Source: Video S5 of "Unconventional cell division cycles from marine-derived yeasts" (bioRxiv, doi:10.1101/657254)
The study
The authors isolated fungi from plankton tows, sediment, sponge and coral, identified them by rDNA sequencing, and filmed living isolates to describe how single cells grow and divide. Four melanized fungi ("black yeasts") were chosen for closer analysis.

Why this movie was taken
It is part of the basic description of one of the four, Phaeotheca salicorniae, isolated from plankton tows and little described before. The cells are a wild isolate with no drug or genetic treatment and no fluorescent marker; contrast is differential interference contrast (DIC) only, so grey levels and shading reflect optical gradients, not a label. Cells were held between a coverslip and an agar pad of the medium type used for isolation. Single panel, 40x dry objective, inverted microscope, one frame every 5 min, 485 frames. The printed clock (hours:minutes) runs from 00:00 to 40:20. Scale bar 10 µm.

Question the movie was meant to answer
How do individual cells of this fungus change in size and shape, where and in what orientation do they divide, and what form does the colony take over time?

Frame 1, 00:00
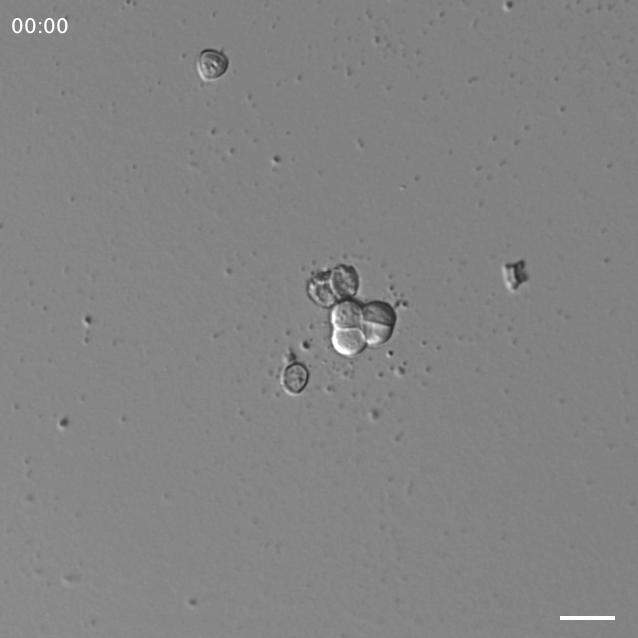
Phaeotheca salicorniae is a melanized ascomycete, a "black yeast", living here as walled single cells and small packets. Each cell's turgor pushes against a stiff wall, so its shape depends on where that wall yields or gains new material. Fungal cells can bud, extend as hyphae, or enlarge all round and split by internal cross-walls (septa). Relatives of this fungus are known for the last mode, sometimes forming daughters inside the old mother wall. The movie asks which mode these untreated cells use, how each division plane relates to the last, and whether daughters stay attached.

At the start, the central packet holds four smooth, turgid cells, each roughly 5–6 µm across, arranged as two pairs. A septum splits each pair, approximately at right angles to the boundary between pairs, as expected if one cell divided twice in perpendicular planes, though those divisions preceded filming. The right-hand pair still shares a nearly continuous round outline across a straight septum, so it probably divided more recently than the notched left pair. No bud or hypha is evident.

The two touching cells above are granular with irregular outlines, and two smaller cells sit alone; these may be dormant, stressed or dead. Only later growth can tell. The angular fragment farther away may be an empty wall.

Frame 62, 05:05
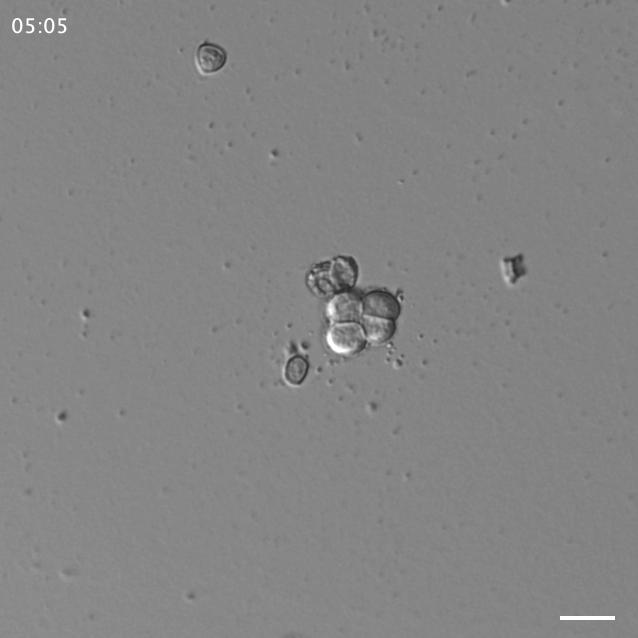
The four cells of the central packet are growing without dividing. The packet widens gradually from about 11.5 to 13 µm and lengthens by a similar proportion, with no new septum, bud or hypha. All four cells enlarge around their free surfaces, so this looks like diffuse expansion: turgor probably stretches a wall that is yielding and being renewed over a broad area, rather than at one polarized tip.

The right-hand pair, which began with a nearly continuous round outline, now shows a notch where its septum meets the outer wall, and each daughter bulges separately. This fits the earlier idea that this pair divided more recently. The daughters are probably rounding up as the wall at their junction remodels or splits, yet they stay attached.

The granular pair and the two lone cells show no comparable growth, which favours dormancy or death over slow growth, though five hours cannot distinguish these.

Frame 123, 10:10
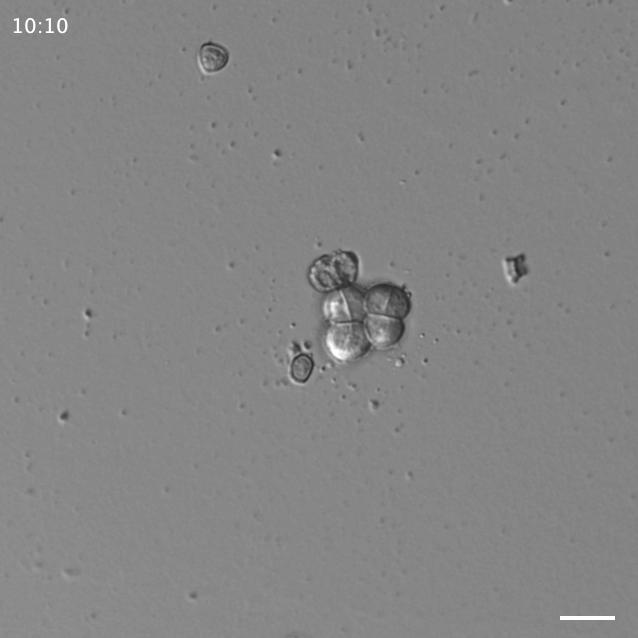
The packet has begun dividing by internal cross-walls. After hours of enlargement, the upper left cell lays down a septum that is faint near 07:40 and distinct by 08:30. The upper right cell follows, its septum faint near 08:55 and clear by about 09:30. Each new wall runs across the full cell, roughly perpendicular to the septum separating that cell from its lower sister, so the division plane has turned about 90°. The mother outlines stay rounded, without a bud or neck, which supports diffuse growth followed by fission. In other fungi, an actomyosin ring constricts as membrane and new wall grow inward (PMC4011870); that probably happens here, after an unseen mitosis.

The lower cells have also grown but show no clear septum, so sisters are not tightly synchronous. The packet, now about 15.5 µm wide, stays attached and nudges the granular pair outward. That pair and the lone cells still show no clear growth.

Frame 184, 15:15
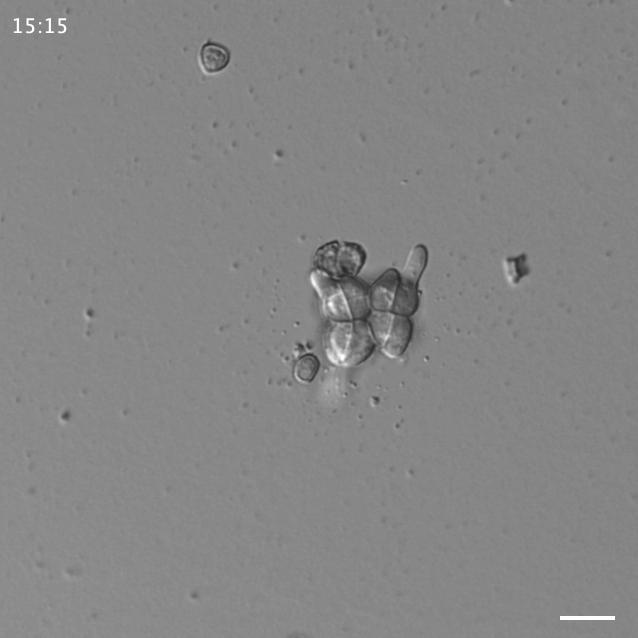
The packet has switched from all-round swelling to polarized growth as well as septation. The lower right cell shows a new septum from about 11:00, and the lower left a faint one from about 12:00 that is clear by 13:00, both roughly perpendicular to the wall shared with the upper sister. All four cells have now divided in a similar orientation. A further round has already started: by 14:45 a wall crosses the outer daughter of the upper left cell, beneath its new bulge, and by 15:15 a fainter one crosses the inner daughter. Both lie roughly at right angles to the previous septum, so the division plane has turned again.

Polarized growth shows first as a blur spreading from the lower left cell from about 11:20, probably an outgrowth leaving focus. The outer daughter of the upper right cell bulges from about 12:15; by 15:15 it is a smooth finger about 3 µm wide and 6–7 µm long, its tip advancing near 3 µm per hour. The outer daughter of the upper left cell follows with a shorter bulge. In other fungi, Cdc42 and actin focus wall-building vesicles at such sites, which probably happens here. Bud or hypha remains undecided.

My earlier reading of diffuse growth followed by fission was therefore incomplete. The granular pair is displaced, still without growing.

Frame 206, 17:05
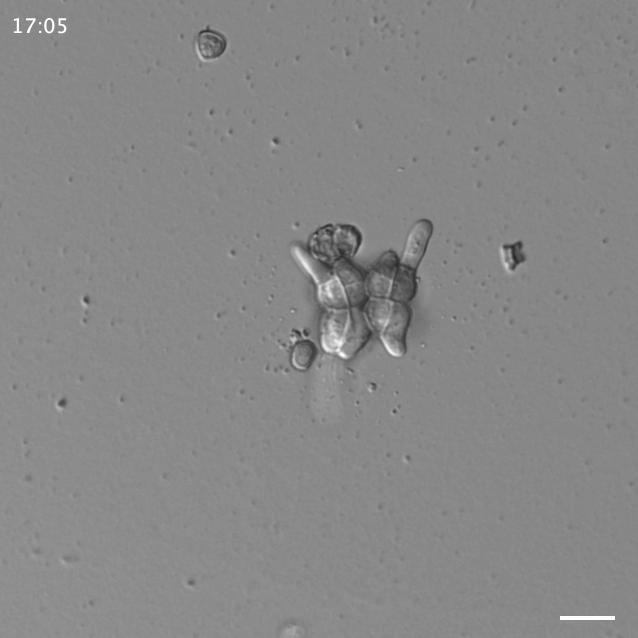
Polarized growth is spreading through the packet, so at least five of its compartments in focus, and probably one out of focus, now build wall mainly at a chosen site. The outer daughter of the upper left cell has turned its bulge into a finger about 7–8 µm long, its tip advancing about 2 µm per hour. The lower right cell tapers into a blunt outgrowth, extending by 2–3 µm; the upper right inner daughter raises a dome and the lower left inner daughter a blunt point. The blur below the lower left cell lengthens outward, favouring an outgrowth leaving focus. The tips point away from the packet's centre, probably because only free walls can yield.

The first finger in focus has slowed to roughly 1.5 µm per hour and become blunter, so some wall is probably still yielding behind its tip. Over the same period the line at its base sharpens into a lasting cross-wall, so a septum now probably separates finger from mother cell. Slowing and septation coincide, though one case cannot link them; bud versus hypha stays open.

The faint wall in the inner daughter of the upper left cell becomes distinct by about 15:35, confirming that this division plane has rotated again. All remain attached.

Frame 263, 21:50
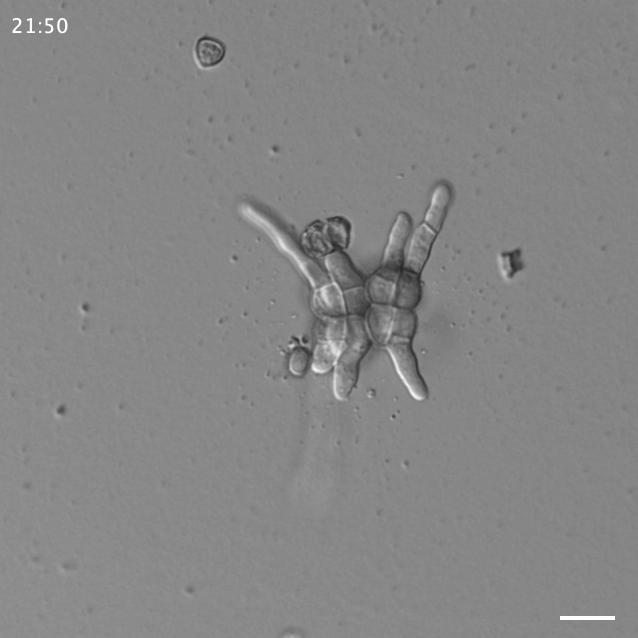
The packet is turning into a small radial colony of hypha-like filaments. The inner daughter of the upper right cell sends out a finger about 9–10 µm long, and the lower left cell's inner daughter follows. The upper left filament is fastest in focus, gaining roughly 11–12 µm (about 2.5 µm per hour) to reach nearly 20 µm. The blur below the lower left cell has itself advanced about 15 µm, to some 28 µm from the packet, so it is very probably a filament out of focus and the longest of all. Most new wall now goes to tips: the packet widens only from about 18 to 20 µm.

The first finger's tip narrows and shifts off axis at 17:25–18:25, then the finger nearly doubles in length. By 21:05 a clear septum crosses it at the slight constriction, about where its tip stood at 17:05. Probably tip growth faltered and resumed, with division following. The lower right filament gains a basal septum by about 18:45 as its tip slows to near 1.2 µm per hour, then speeds up to about 2.5. A transverse wall also cuts off a blunt lobe of the lower left outer daughter by about 18:45.

Septate filaments without detachment favour hyphae over budding, though the constriction leaves pseudohypha-like growth possible. The granular pair and lone cells still show no growth beside growing neighbours, favouring death or deep dormancy.

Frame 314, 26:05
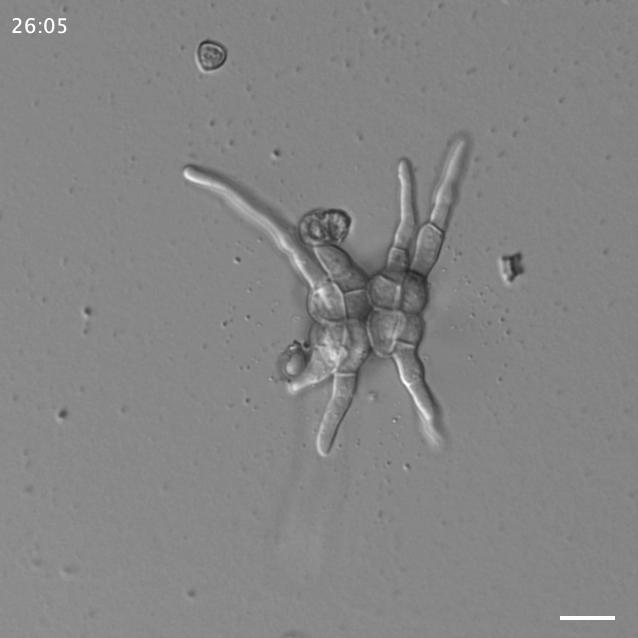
Most growth now occurs at filament tips, with septa closing off the older parts behind them. The upper left filament gained about 12 µm (near 2.8 µm per hour), while the other focused filaments added roughly 9–11 µm each. In the first finger, the septum stays almost in place as the tip advances some 9 µm beyond it. The segment behind barely lengthens but widens slightly, so its wall probably still yields sideways.

Basal septa become clear by about 23:15 in the filaments of both inner daughters (upper right and lower left). The lower left tip nearly stalls meanwhile, at about 0.9 µm per hour, then speeds up again. The lower right filament adds a second septum by about 24:40, at a constriction roughly 4 µm behind its 21:50 tip, near where that tip stood about 20:00, just after its slow spell. This repeats the first finger's pattern, so slow spells around septation, followed by narrower regrowth, may be usual. In other ascomycetes, septal pores keep such compartments connected (PMC5745230); that is unseen here.

The blunt lobe of the lower left outer daughter, long nearly static, tapers into an outgrowth beside the lone cell from about 24:00. The upper left inner daughter stays blunt against the granular pair for most of the interval, perhaps obstructed. All compartments remain attached, strengthening the case for septate hyphae, though the constrictions remain pseudohypha-like.

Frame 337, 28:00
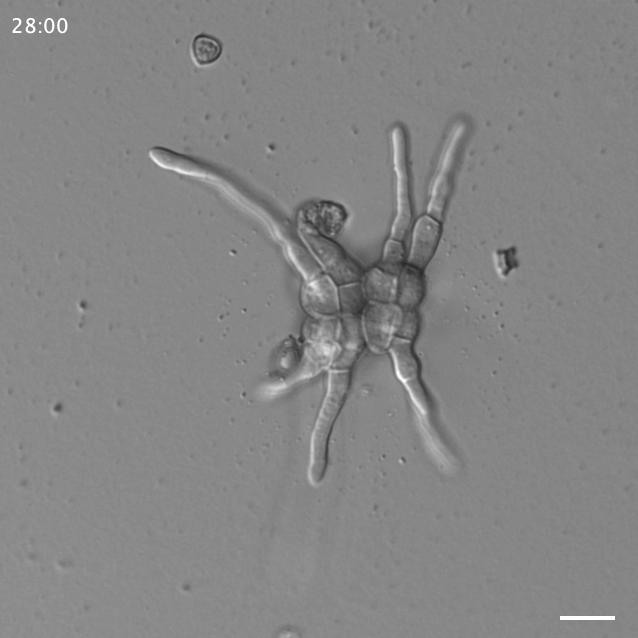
The colony is investing mostly in tip growth while its central packet barely widens. The upper left filament advances about 6 µm (near 3 µm per hour), as do the lower left and lower right filaments, the latter tilting out of focus. The upper right inner daughter's filament gains about 5 µm. Existing basal septa hold their places and no new one is unambiguous, so elongation currently outpaces visible division. Vesicle delivery probably remains concentrated at the tips.

The first finger gains only about 2 µm in view, but its tip is blurred, so true slowing and growth out of plane cannot be separated. The outgrowth beside the lone cell lengthens by roughly 5 µm and passes it.

The upper left inner daughter now narrows and curves along the flank of the granular pair, nudging it slightly. My earlier suggestion of obstruction should be revised: contact may have delayed or deflected this tip, but did not stop it. The granular pair still shows no growth of its own.

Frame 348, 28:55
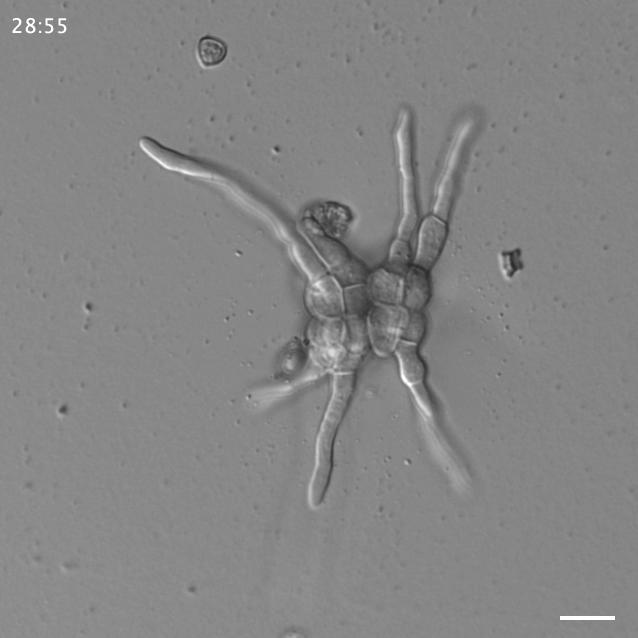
The colony continues to elongate at its filament tips, with no clear change in form. Relative to the lone cells, the upper left, lower left and lower right filaments each gain roughly 4 µm in 55 minutes, and the upper right inner daughter's filament about 3 µm. That is nearer 4 than 3 µm per hour, a modest acceleration if it lasts. In other fungi, a lengthening hypha speeds up as more cytoplasm behind the tip supplies wall-building vesicles, which may be happening here.

The newest wall of the upper left and upper right inner filaments is slightly narrower and angled from the older tube, so their growth sites have probably shifted a little within the tip. The first finger and the outgrowth beside the lone cell also lengthen, but blur limits measurement.

The packet barely widens, existing septa stay in place and no new one is certain, so elongation again outpaces visible division. The granular pair remains inert.

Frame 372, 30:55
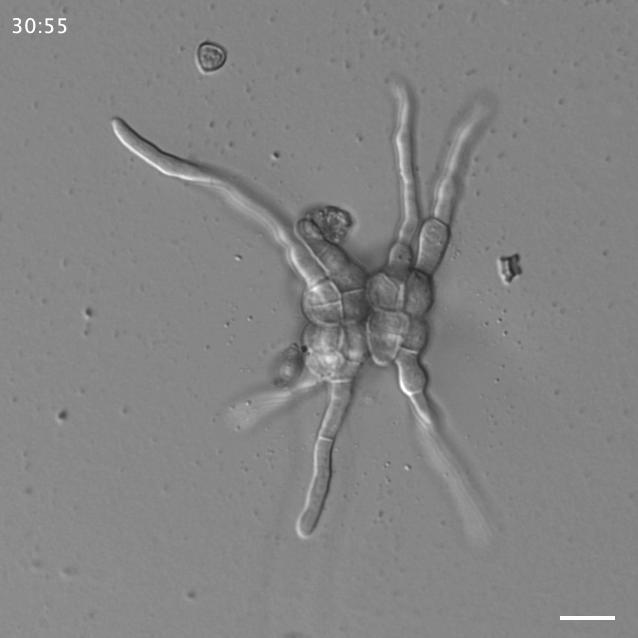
The colony now combines tip growth with new cross-walls, so both the filaments and the packet are being compartmentalized. The lower left filament gains a septum, first visible near 30:20 and clear by 30:35, about 11 µm beyond its basal septum, leaving a terminal cell about 18 µm long that still carries the growing tip. This septum crosses an older part of the tube without a marked constriction, which favours a true hypha over a chain of elongated buds. In the packet, the outer daughter of the upper left cell acquires a septum, faint near 30:10 and clear by 30:25, roughly perpendicular to its wall with the inner daughter. Mitosis probably preceded both divisions, though nuclei are unseen.

The lower left tip slows from about 4 µm per hour near 29:00 to about 1.6 around this septation, as filaments also did when their basal septa formed. Wall-building vesicles may be diverted to the septum, though timing alone cannot show that. The upper left filament continues near 3.5 µm per hour, so the acceleration I suggested was not sustained.

The upper left inner daughter's tip scarcely advances beside the granular pair, but a faint cross-wall appears partway along its tube from about 29:55. The short basal segments of the right-hand filaments bulge slightly, suggesting some sideways wall yielding continues.

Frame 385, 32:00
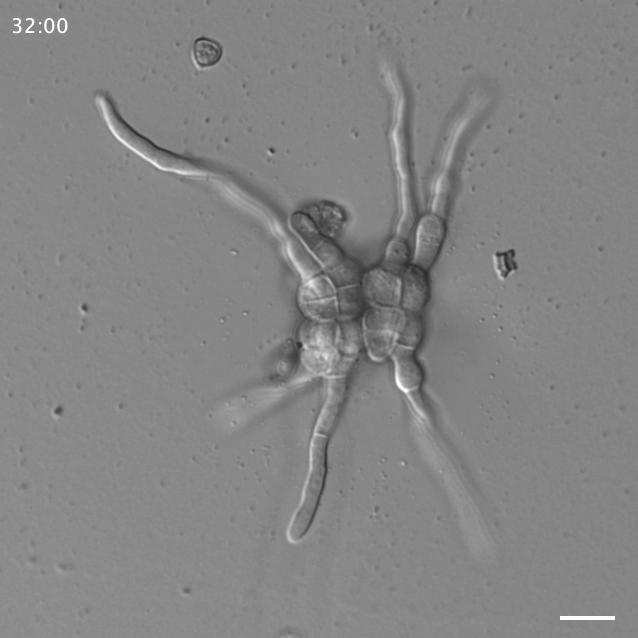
The filaments keep extending from their tips while the packet continues to subdivide. Relative to the lone cells, the upper left filament gains about 4.5 µm (near 4 µm per hour). The lower left tip gains only about 2 µm: it is still in the slow spell that accompanied its septum and begins to recover only near the end. Neighbouring tips in the same medium thus slow independently, which points to a cause inside the filament rather than in its surroundings. The upper left tip also bends as it extends. The older tube keeps its course, so the growth site has probably shifted within the tip dome rather than the whole filament swinging.

The upper left inner daughter barely advances beside the inert granular pair, but the faint cross-wall partway along it becomes more distinct, so it is probably septating even with its tip slowed. In the lower right inner compartment, the pale transverse band present since about 27:05 now reads as a line reaching both sides, probably another septum, though focus could mimic it. The outer daughter's recent septum persists, confirming that division. The blurred tips also extend, but their rates are uncertain. Nothing detaches.

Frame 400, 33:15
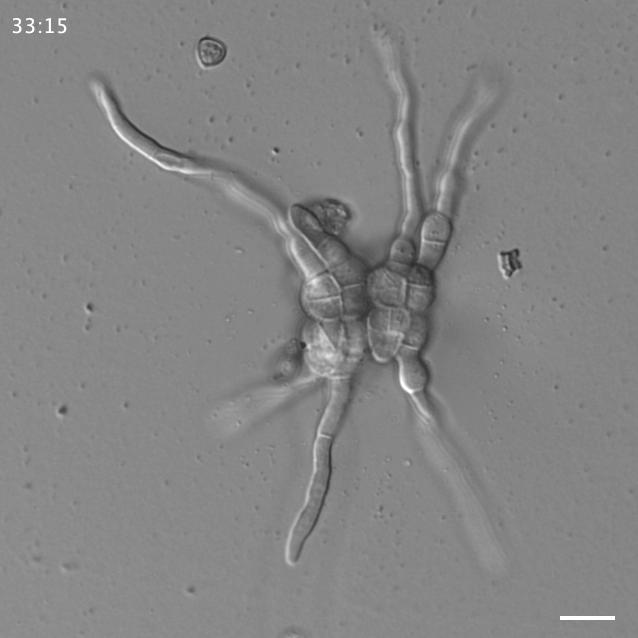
The colony is subdividing older compartments while its tips keep extending, so growth and division are running together in different places. The swollen basal segment of the first finger completes a septum, faint at 32:00 and distinct by about 32:35. The segment is therefore still dividing well behind its tip, and this looks like true intercalary septation. In the packet, the upper right outer cell gains a cross-wall within the same half hour, roughly perpendicular to its wall with the inner daughter. A second line in the lower right inner compartment meets the earlier band in a T and stops there. The band is therefore a completed septum, and one of its two daughters is now dividing at right angles to it. An oblique wall is clear in the lower left outer cell by 32:55.

Relative to the lone cell, the lower left filament recovers to about 3.5 µm per hour and narrows at its tip, gaining over 4 µm, while the upper left gains only about 3 µm. Its slow spell was therefore temporary. In the upper left filament a faint line first crosses older tube at 33:15, possibly a septum. The granular pair remains inert.

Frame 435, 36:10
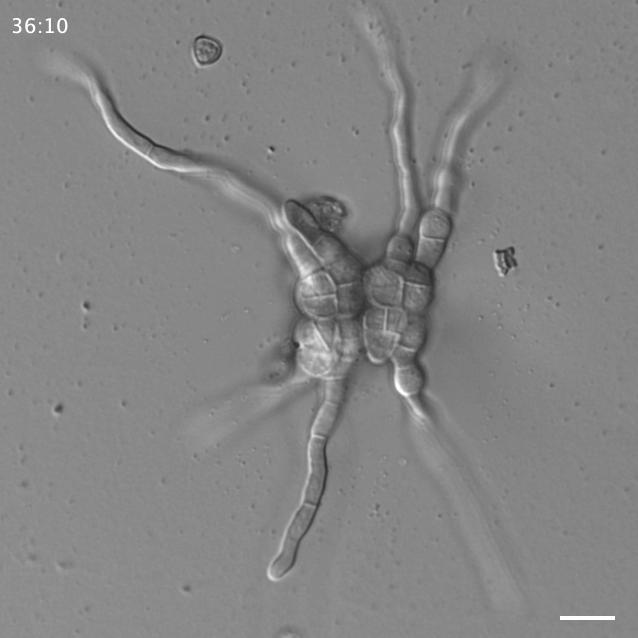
Compartmentalization is catching up with tip growth. By about 35:05 the lower left filament has a new septum some 12–13 µm beyond the previous one, splitting its long terminal cell into two roughly equal parts while the tip half stays attached. At about the same time a wall crosses its basal segment, a further intercalary division. This tip slows from over 3 to about 0.9 µm per hour as these septa form and becomes blunter, still advancing only near 1.2 at 36:10. This is the second time it has slowed with septation, which strengthens the link. Wall-building vesicles may be shared with the septum, but nothing here reports them.

The upper left filament's faint line becomes a clear septum by 33:35. Its tip still gains roughly 8–9 µm (near 3 µm per hour) as it leaves focus, so slowing is not colony-wide. The lower right filament divides too: a wall appears near 33:45 between its basal septum and its constriction, and the segment beyond it rounds up, consistent with sideways wall yielding under turgor.

In the packet, the T of walls in the lower right inner compartment is now distinct, confirming septation in two planes there. The upper left inner tip remains nearly stalled, and the granular pair inert.

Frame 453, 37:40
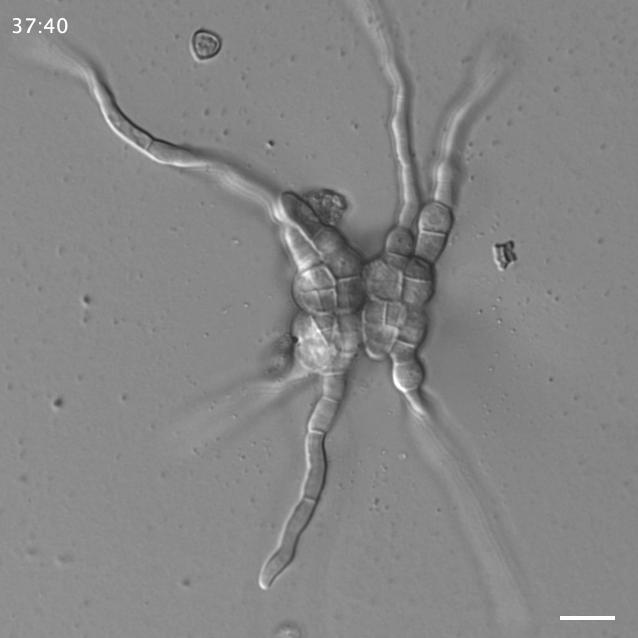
The lower left filament has resumed tip growth after its pause. Its tip gains about 3 µm relative to the lone cell, near 2 µm per hour against about 1 while its septa formed, and changes from blunt to tapered beyond a slightly swollen stretch. Wall-building vesicles have probably refocused on a smaller patch, repeating the slow spell and narrower regrowth seen in other filaments. The slowing was therefore temporary, and recovery after the septa are complete fits a link with septation, though its cause remains unknown.

The packet divides again. In the outer daughter of the upper left cell, the lower of its two halves gains a wall between about 36:55 and 37:10, roughly perpendicular to the septum above it. As in the lower right inner compartment, the new wall stops at the older one, so each daughter divides within its own walls. A short line also meets the oblique wall in the lower left outer cell, probably another septum.

The septa in the lower left and upper left filaments hold their places while the tips beyond extend. The upper left inner tip gains only about 1 µm, and the granular pair remains inert.

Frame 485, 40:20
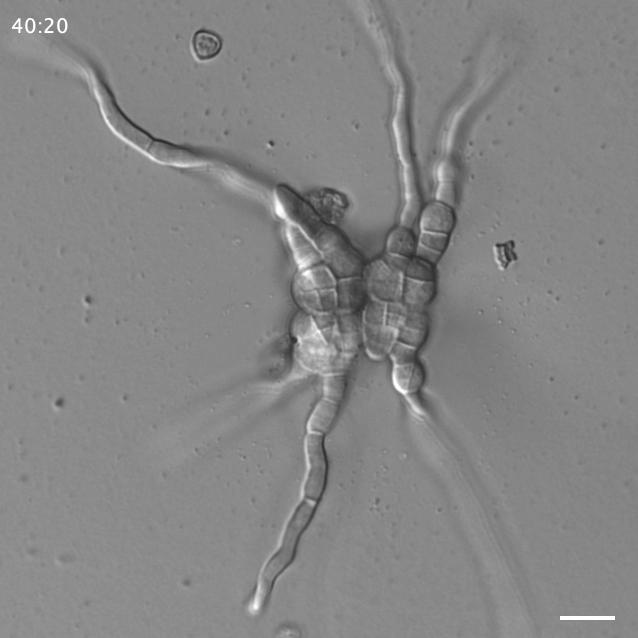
The filament bases are now dividing like the packet, so swollen hyphal segments may be returning to multi-plane division. In the lower right filament, the rounded segment near the base acquires a wall running roughly along the filament axis, faint from about 38:05–38:30 and distinct by 39:20. The lower half of the first finger's swollen base also gains a probable new cross-wall late in the interval. Sideways wall yielding may make these segments wide enough for the division plane to turn, though spindle orientation is unseen.

Tip growth continues as well. The lower left tip narrows and gains about 5 µm (near 2 µm per hour, much as before), reaching nearly 3 µm per hour around 38:55 before blur limits measurement. The upper left inner tip tapers and gains about 2 µm, so it had slowed rather than stopped.

Over 40 hours, four cells became an attached, multi-plane septate packet radiating septate hyphae, with no detached daughters. The granular pair never grew, so death or deep dormancy remains the best reading.

